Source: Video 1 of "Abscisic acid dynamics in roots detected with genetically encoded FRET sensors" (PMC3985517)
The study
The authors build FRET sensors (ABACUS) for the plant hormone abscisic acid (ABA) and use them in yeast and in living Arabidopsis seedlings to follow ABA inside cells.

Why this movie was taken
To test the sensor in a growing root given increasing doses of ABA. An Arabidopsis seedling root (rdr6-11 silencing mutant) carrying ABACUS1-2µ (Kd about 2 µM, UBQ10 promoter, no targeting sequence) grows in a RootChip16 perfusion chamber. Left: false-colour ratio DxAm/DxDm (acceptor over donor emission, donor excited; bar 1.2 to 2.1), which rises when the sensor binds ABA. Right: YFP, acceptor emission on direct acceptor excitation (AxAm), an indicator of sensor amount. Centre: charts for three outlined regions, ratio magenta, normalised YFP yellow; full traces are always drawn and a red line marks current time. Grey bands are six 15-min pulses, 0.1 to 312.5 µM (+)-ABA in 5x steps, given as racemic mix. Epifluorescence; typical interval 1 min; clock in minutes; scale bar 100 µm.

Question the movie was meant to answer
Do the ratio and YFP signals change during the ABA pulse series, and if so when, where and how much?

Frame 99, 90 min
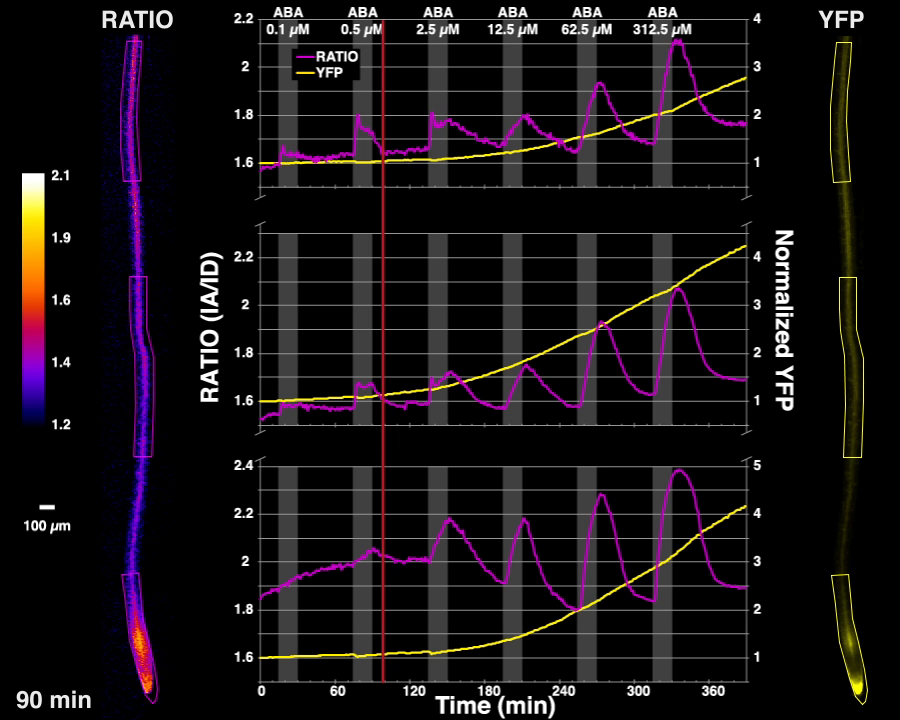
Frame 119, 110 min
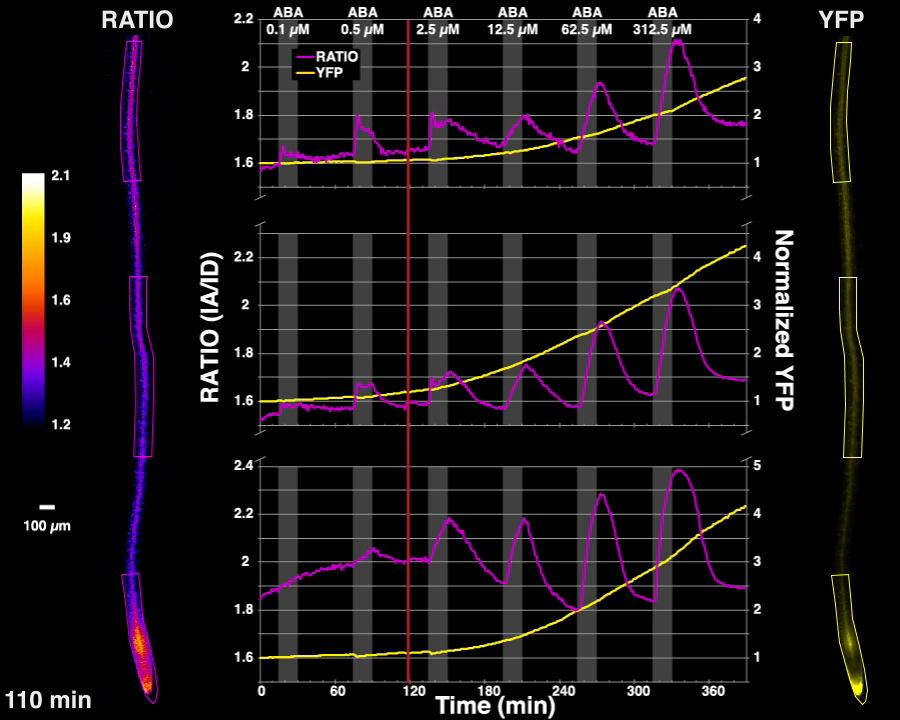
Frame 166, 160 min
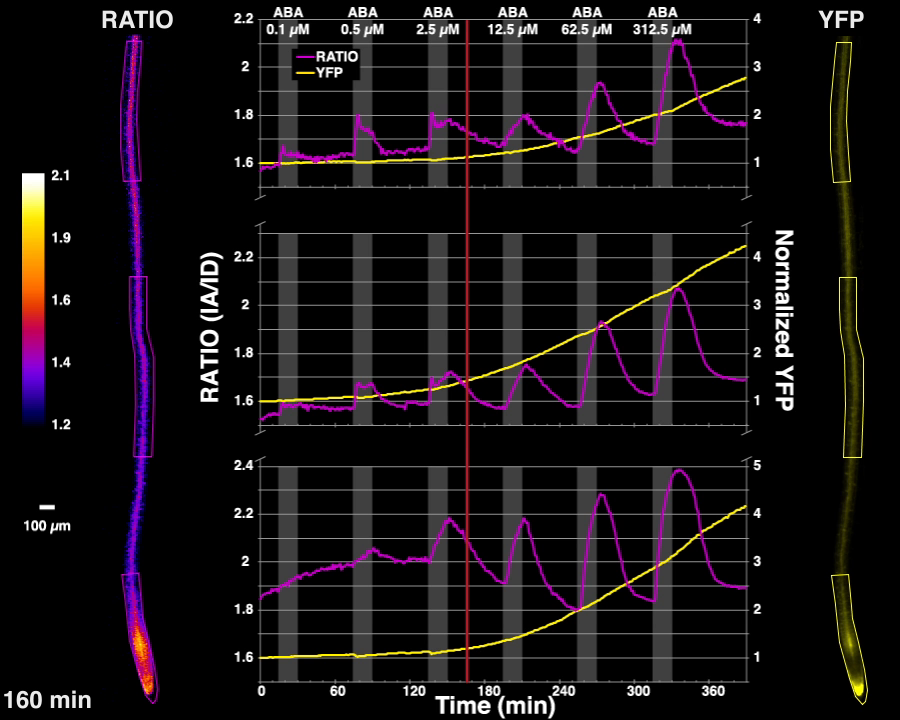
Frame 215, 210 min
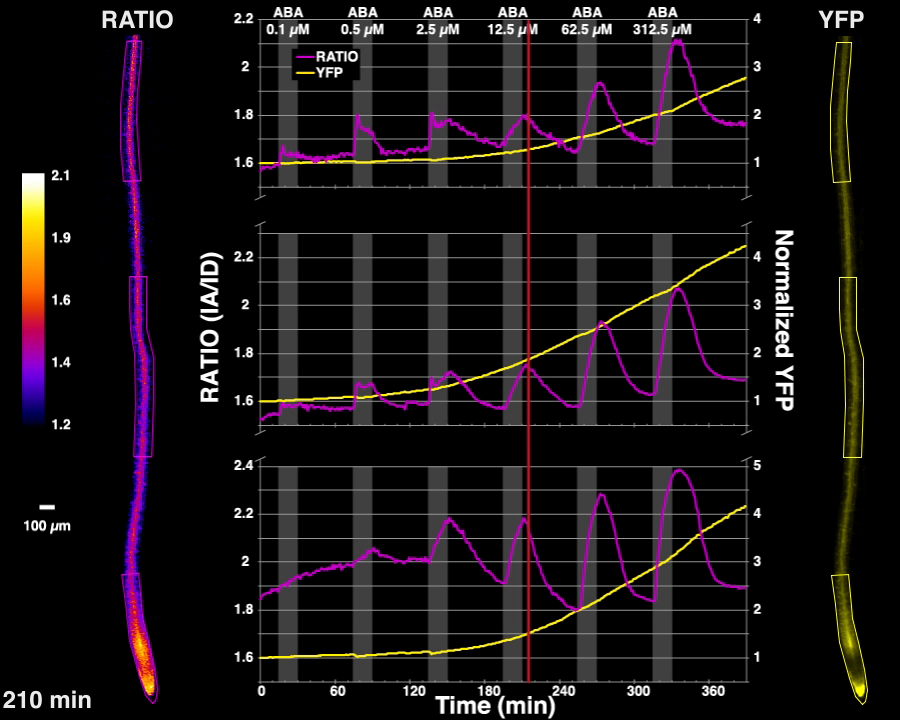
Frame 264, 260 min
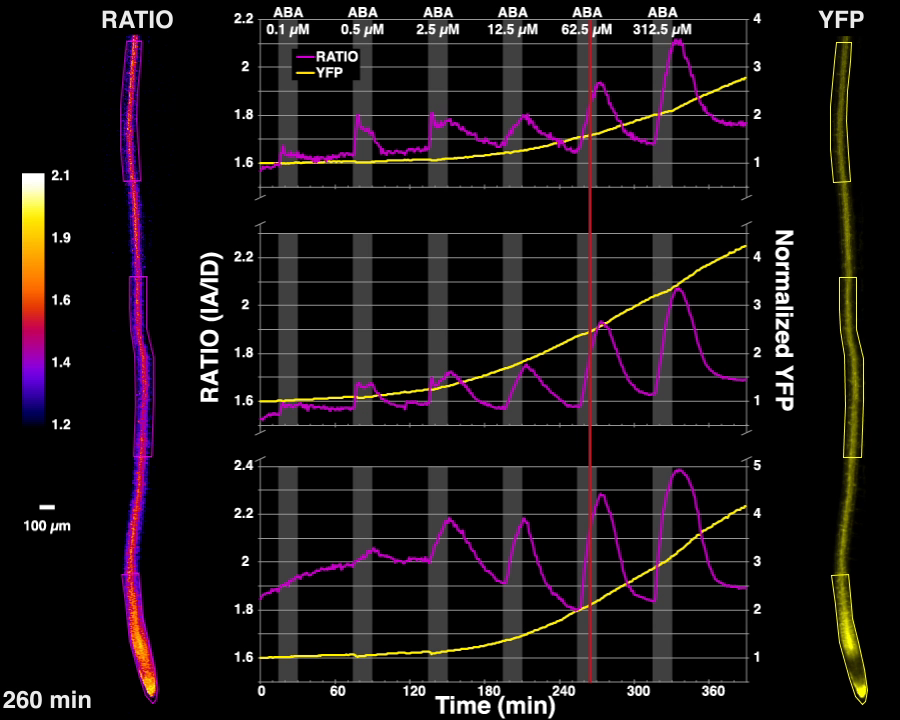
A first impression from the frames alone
Tip cells may clear ABA faster after prior exposure, while older regions do not speed up. Seen: the tip's fall to half of its gain shortens from about 19 min after 2.5 µM to about 13 min after 12.5 µM, although external ABA was fivefold higher; the middle and oldest regions go from about 14 to 16-17 min. Known: ABA induces its own 8'-hydroxylase genes in plants. Inference: the first strong dose may have primed catabolism, conjugation or export in the tip within about an hour. Uneven sensor gain within the tip region and a drifting baseline could mimic this.

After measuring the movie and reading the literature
Root tip clears ABA faster after earlier doses
In the one root filmed, the tip lost the stress hormone ABA about one and a half times faster after a second strong dose while the middle of the root did not change, and the source paper already reports such speeding up in root tips.

Plant cells must remove abscisic acid (ABA) as well as import it. The first reader saw a root tip recover faster after 12.5 than after 2.5 µM ABA while older regions did not. The evidence is one root in which dose and history rise together, and the half of the claim about older regions holds only in part.

The tip effect is seen clearly. From the same peak ratio, half the fall took 19.1 min, then 12.8 min, a speeding of 1.53 (1.38-1.73). At matched ratios the fall was twice as steep, so saturation is not the cause. Decoded along the axis, 4 of 4 tip zones shorten, which answers the worry about uneven sensor gain. Against this, the transition zone reverses if measured to its pre-pulse baseline, and tip falls lengthen again at 312.5 µM.

The middle region does not change: 1.00 (0.80-1.17), 0 of 4 bins. A planted 1.5-fold change was recovered there, so a tip-sized effect would have been seen. The oldest region is unresolved: 1.10 (0.83-1.43), 3 of 3 bins nominally shorter, and 1.33-fold faster by 62.5 µM. The reader's slowing of older regions came from mixing two definitions of 'half'. Steps at pulse onset in both older traces, resembling those of the non-responsive sensor, add doubt.

The source paper already gives the main result. With identical pulses, Root A on its second pulse falls fast while Root B, at the same clock time on its first, falls slowly (Fig 9B). Zones of the tip and elongation region converge (Fig 9A), and a nuclear-sensor tip repeats it (Fig 12G). That is 4 of 4 plotted repeat-pulse cases. The other titrated tip, Fig 6B, does not speed up over this dose step and was already fast. Naive roots fall more slowly still (Fig 7A), suggesting that small early doses had partly primed this tip; that is inference.

Mechanism is untested here. Longer elimination in cyp707a1 cyp707a3 root tips (PMC10356609) makes induced hydroxylases plausible, and the source paper lists conjugation and compartmentation too.

What remains beyond the paper is small: the middle of one root, over one dose step, showed no acceleration. It may have been primed already. Identical repeated pulses with zones along the mature root, in wild type and cyp707a mutants, would decide.

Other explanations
1. Uneven sensor gain or changing mixture in the tip region. For: YFP rises unequally. Against: 4 of 4 narrow tip zones shorten to trough. About 5% as main cause.
2. Baseline drift. For: tip trough falls 1.92 to 1.81, and the transition zone changes sign with the baseline chosen. Against: detrended tip 18.3 then 11.2 min. About 7%.
3. Sensor saturation. Would slow, not speed, the fall from a higher level; peaks are equal; approximate occupancy gives 14.3 then 8.0, or 16.7 then 9.6 min. About 2% for this step; it may explain the longer fall at 312.5 µM.
4. Time on the chip rather than ABA. Not testable in the movie; against it, Root A and Root B differ at the same clock time. About 5%.
5. The older regions do speed up, hidden by low signal and by instant steps at the 0.5 and 2.5 µM onsets (non-responsive sensor shows pulse-locked steps). For: oldest bins 3 of 3 nominally shorter, and 1.33x by 62.5 µM; approximate occupancy times for the middle fall 13.5 to 9.6 or 14.3 to 12.0 min by 62.5 µM. Against: middle bins 0 of 4, planted change recovered. About 50% for the oldest, 20% for the middle.

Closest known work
Nearest: PMC3985517 (source; passages and figures opened). Same: ABA exposure accelerates elimination, same sensor, identical pulses and an unexposed control. Differs: zones limited to tip and transition/elongation zone. Left as new: in one root, the middle region shows no change over one dose step.
PMC10356609 (passages opened; its figures not seen): cyp707a1 cyp707a3 root tips have a longer ABA elimination half-life, with some elimination remaining. It supports hydroxylases in tip clearance; the passages read do not test acceleration by prior ABA or mature root.
PMC3985518 (opened by keyword): no matching passage.
PMC3985516 (read): commentary, nothing on regional clearance.

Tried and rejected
Pre-pulse-baseline half-times as sole measure: baselines drift, and they disagree with trough-based ones in the oldest region and transition zone. Free-plateau exponential fits: unstable where the fall was near linear (tip 38 then 10 min, oldest 49 min). Largest slope relative to fall: tip rises 3.9 to 5.6 %/min, middle 4.5 to 4.2, oldest 6.2 to 5.2, but single-point slopes are noisy. Elongation-zone bins: falls only about 0.02. Cap bin: fixed while the tip grows through it, so late values are unreliable. Tip tracking failed on the drawn outline. Colour decoding is approximate (median colour-table distance 19). A step near 115 min in pixel traces precedes the window. One script crashed and was rerun.

